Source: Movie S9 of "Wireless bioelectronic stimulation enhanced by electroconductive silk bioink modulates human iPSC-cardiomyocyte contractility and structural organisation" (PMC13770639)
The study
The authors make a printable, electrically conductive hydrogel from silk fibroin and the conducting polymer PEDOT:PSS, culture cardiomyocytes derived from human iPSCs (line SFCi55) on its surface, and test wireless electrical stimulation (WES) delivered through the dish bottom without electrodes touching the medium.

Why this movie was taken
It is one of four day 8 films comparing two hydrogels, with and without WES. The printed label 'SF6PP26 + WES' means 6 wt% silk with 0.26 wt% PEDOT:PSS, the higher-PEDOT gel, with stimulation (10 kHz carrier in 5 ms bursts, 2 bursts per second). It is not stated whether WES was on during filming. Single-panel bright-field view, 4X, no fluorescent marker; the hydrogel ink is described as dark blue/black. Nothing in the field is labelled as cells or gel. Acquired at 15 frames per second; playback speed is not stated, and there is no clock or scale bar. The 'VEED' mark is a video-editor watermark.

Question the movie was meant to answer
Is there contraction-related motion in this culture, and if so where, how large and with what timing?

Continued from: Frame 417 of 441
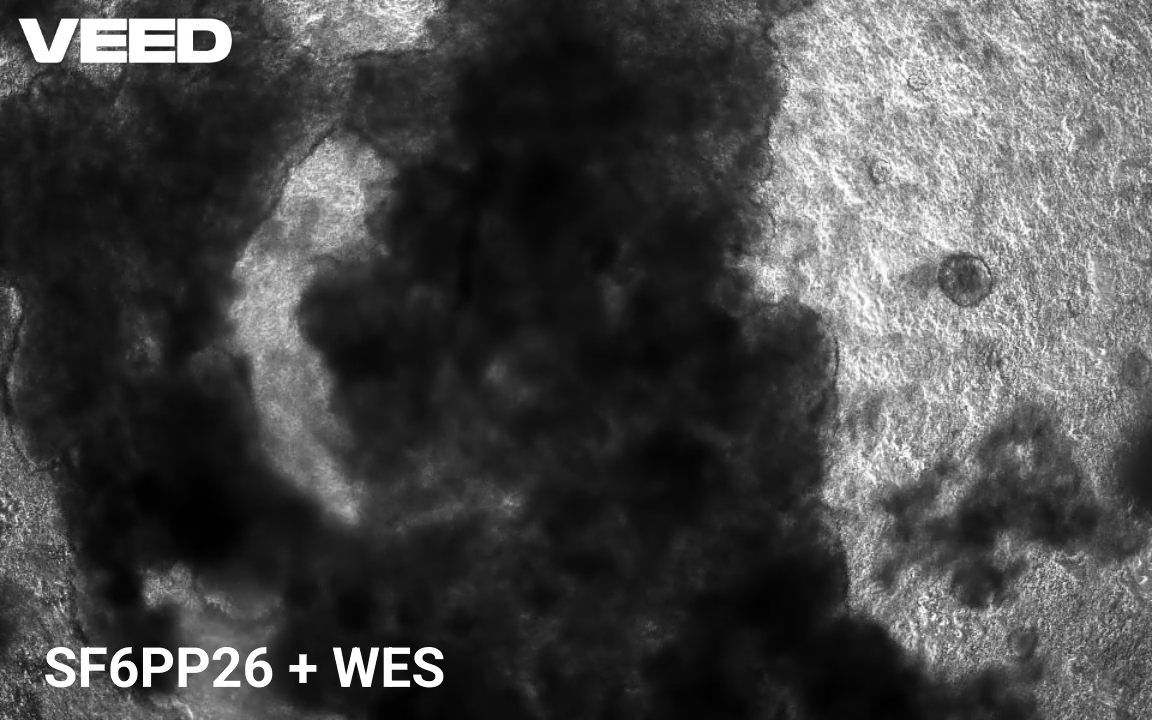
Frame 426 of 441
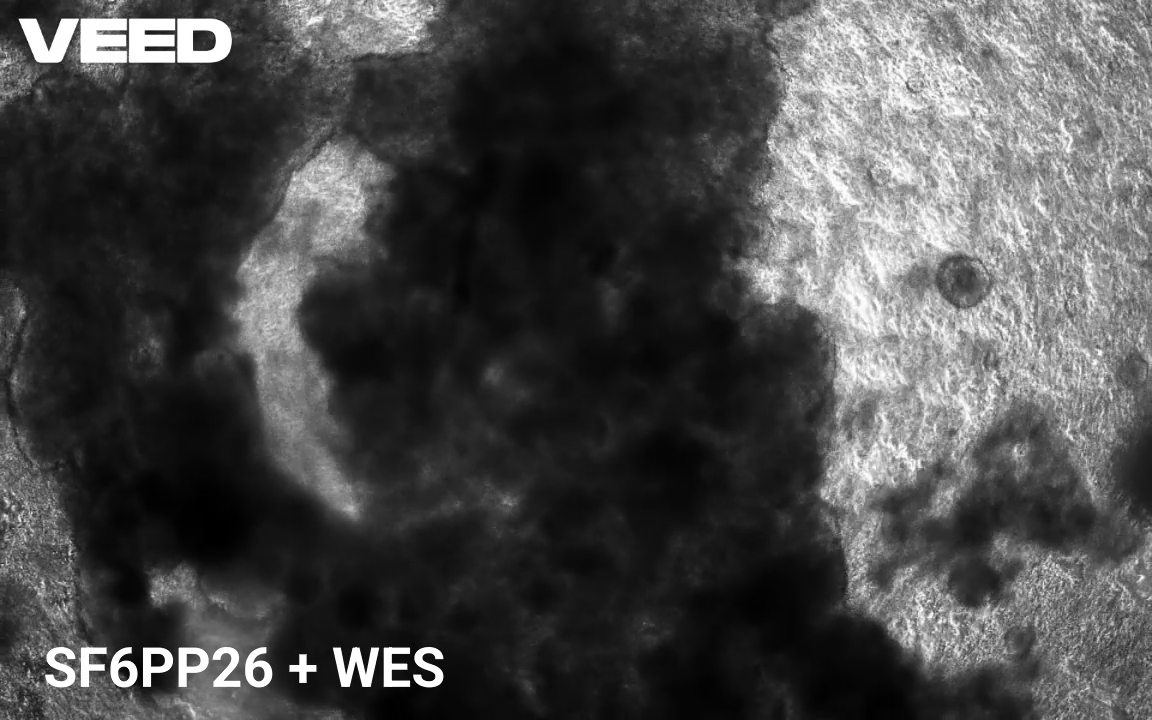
The culture begins its fifth beat, as the steady rhythm predicted. The layer is quiet for about the first three frames; one camera image then shows the rounded body, the clumps and the edge of the opaque mass starting to move together, and the next carries the body to nearly two thirds of the shift seen in earlier beats. Its rim softens and the layer streaks and brightens beside the mass. The far gap's outer edge shifts inward from the other side, slightly ahead in proportion. Cells in or under the mass are probably shortening and dragging both sides, in depth as well as sideways, after calcium release engages their cross-bridges.

The onset falls about 1.4 s after the fourth at 15 images per second, giving four intervals between about 1.39 and 1.44 s, near 43 beats per minute. Such regularity suits one dominant pacemaker region exciting coupled cells. It is not a whole number of 0.5 s burst periods, so locking to every third burst is unlikely unless the camera rate was lower than stated. The contraction is still building, and release has not begun.

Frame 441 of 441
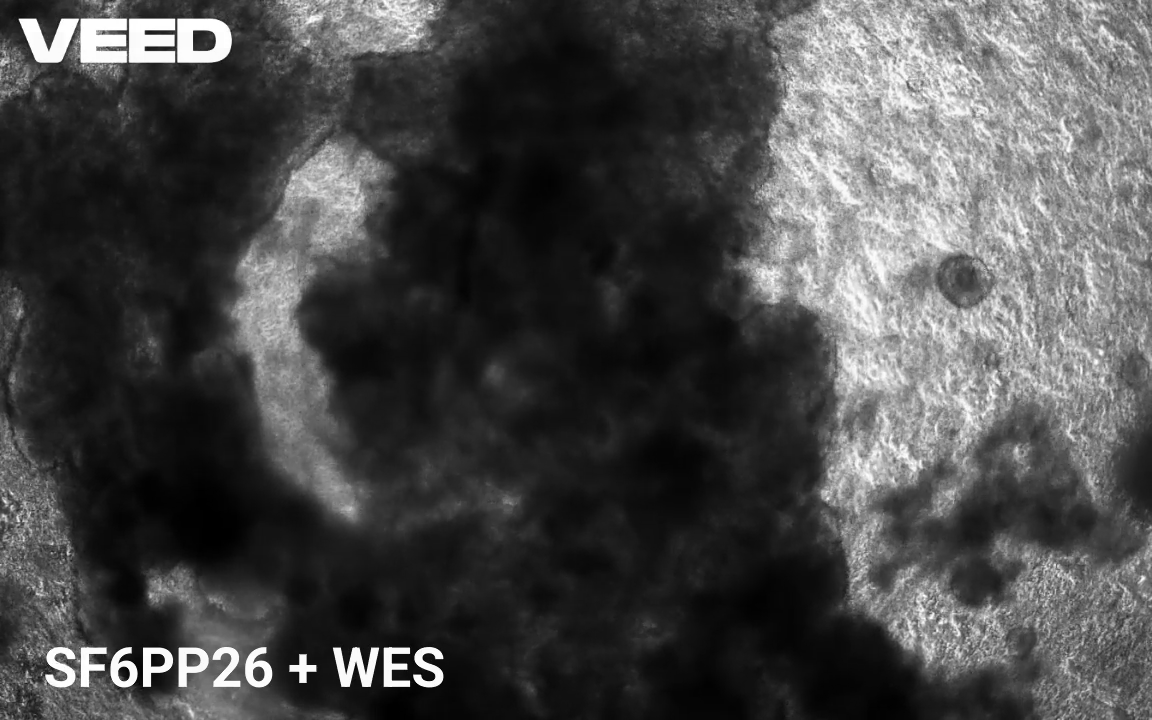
The culture completes its fifth pull and begins to relax, so the film ends partway through release. Shortening builds further at first: the rounded body reaches its full shift of about a tenth of its width, the textured layer streaks more and small ring-like features in it blur. The body then gives back a little in the next camera image and about half by the last, and the far gap's outer edge moves outward. The layer is still blurred when the film stops, so depth has not yet recovered. Falling calcium is probably letting cross-bridges detach so the attached layer recoils.

Onset to half-release again takes roughly 0.3 s at 15 images per second, with no added twitch.

Across the film, the culture shows five similar pulls about 1.4 s apart, with peak shifts alike within about 5%, converging on the part of the opaque mass beside the gap. Coupled cardiomyocyte beating explains this best. The rhythm excludes one visible beat per burst, but whether WES altered rate or strength requires matched unstimulated cultures and knowledge of whether it was on.

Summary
Cardiomyocytes in such cultures contract when an action potential releases calcium and cross-bridges shorten sarcomeres; gap junctions let connected cells pull together, and the gel or cell layer recoils as calcium is removed. None of these steps is imaged here, only the resulting motion. The film holds each camera image for four or five frames, about 103 images in all; times assume each is one exposure at 15 per second, and lengthen in proportion if exposures were skipped. The culture rests for about 0.9 s, then makes five similar pulls about 1.4 s apart, near 43 per minute. Each reaches its peak in roughly 0.2 s and begins to release within about one image, without a plateau; sideways motion is over in about 0.5 s, while fine texture takes 0.8 to 0.9 s to return, probably as the layer settles in depth. The textured layer and rounded body on one side, and the opaque tissue beyond the gap on the other, converge on the part of the mass beside the gap. Four times they return to the same rest position, so the layer and gel behave elastically; the film ends during the fifth release. Coupled beating in or under the mass is the likeliest cause.

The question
Largely answered for motion. Reversible, converging motion is clear, and contraction is its best explanation. Frames 57 to 70, 147 to 160, 237 to 250, 327 to 340 and 417 to 430 show the pulls; frames 74 to 87, 164 to 177, 254 to 267, 344 to 357 and 434 to 441 show release; frames 138, 228, 318 and 408 show rest. Motion spans the field and is similar on both sides, falling to almost nothing in the mass just inside the gap. The body shifts by about a tenth of its width, with peaks alike within about 5%; without a scale bar neither micrometres nor force can be given. The four intervals are about 1.39, 1.44, 1.40 and 1.40 s, excluding one visible beat per 2 Hz burst. In one unstimulated film of the same gel, the only clear motion found is a small local twitch beside a rounded cluster, several times smaller than here, while the opaque masses stay still. One field each cannot show that WES caused the difference, and the source cells remain unidentified.

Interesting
1. The beat is regular but is not a whole number of burst periods: 1.4 s is about 2.8 bursts, and capture of every third burst would need 1.5 s. The slightly longer second interval, and beats that are not copies of one another, make a looped clip unlikely. One dominant pacemaker is the simplest explanation, though a camera running about 6% slow would rescue 1:3 capture. Other stem cell-derived cardiomyocytes conditioned at 2 Hz kept beating near 2 Hz afterwards (PMC4735644), unlike these. Recordings with burst timing logged and WES switched off and on would decide.

2. The textured layer moves almost as one piece and lags the mass interior slightly, by about a third of an image, while the mass shortens by about 1%. The layer and body are therefore probably towed. The layer also blurs during the pull and recovers focus after it has recoiled, so sideways tracking underestimates motion; the direction in depth is unknown. Fast volumetric imaging with beads in the gel would measure it.

3. The translucent gap narrows by roughly 4 to 9%, far more than the neighbouring mass shortens, because its outer side moves in while its inner side hardly does. The gap may be a thin, compliant seam squeezed by cells on both sides, or may itself hold contracting cells. This is tentative. Calcium imaging from above, troponin staining and local stiffness mapping would help decide.

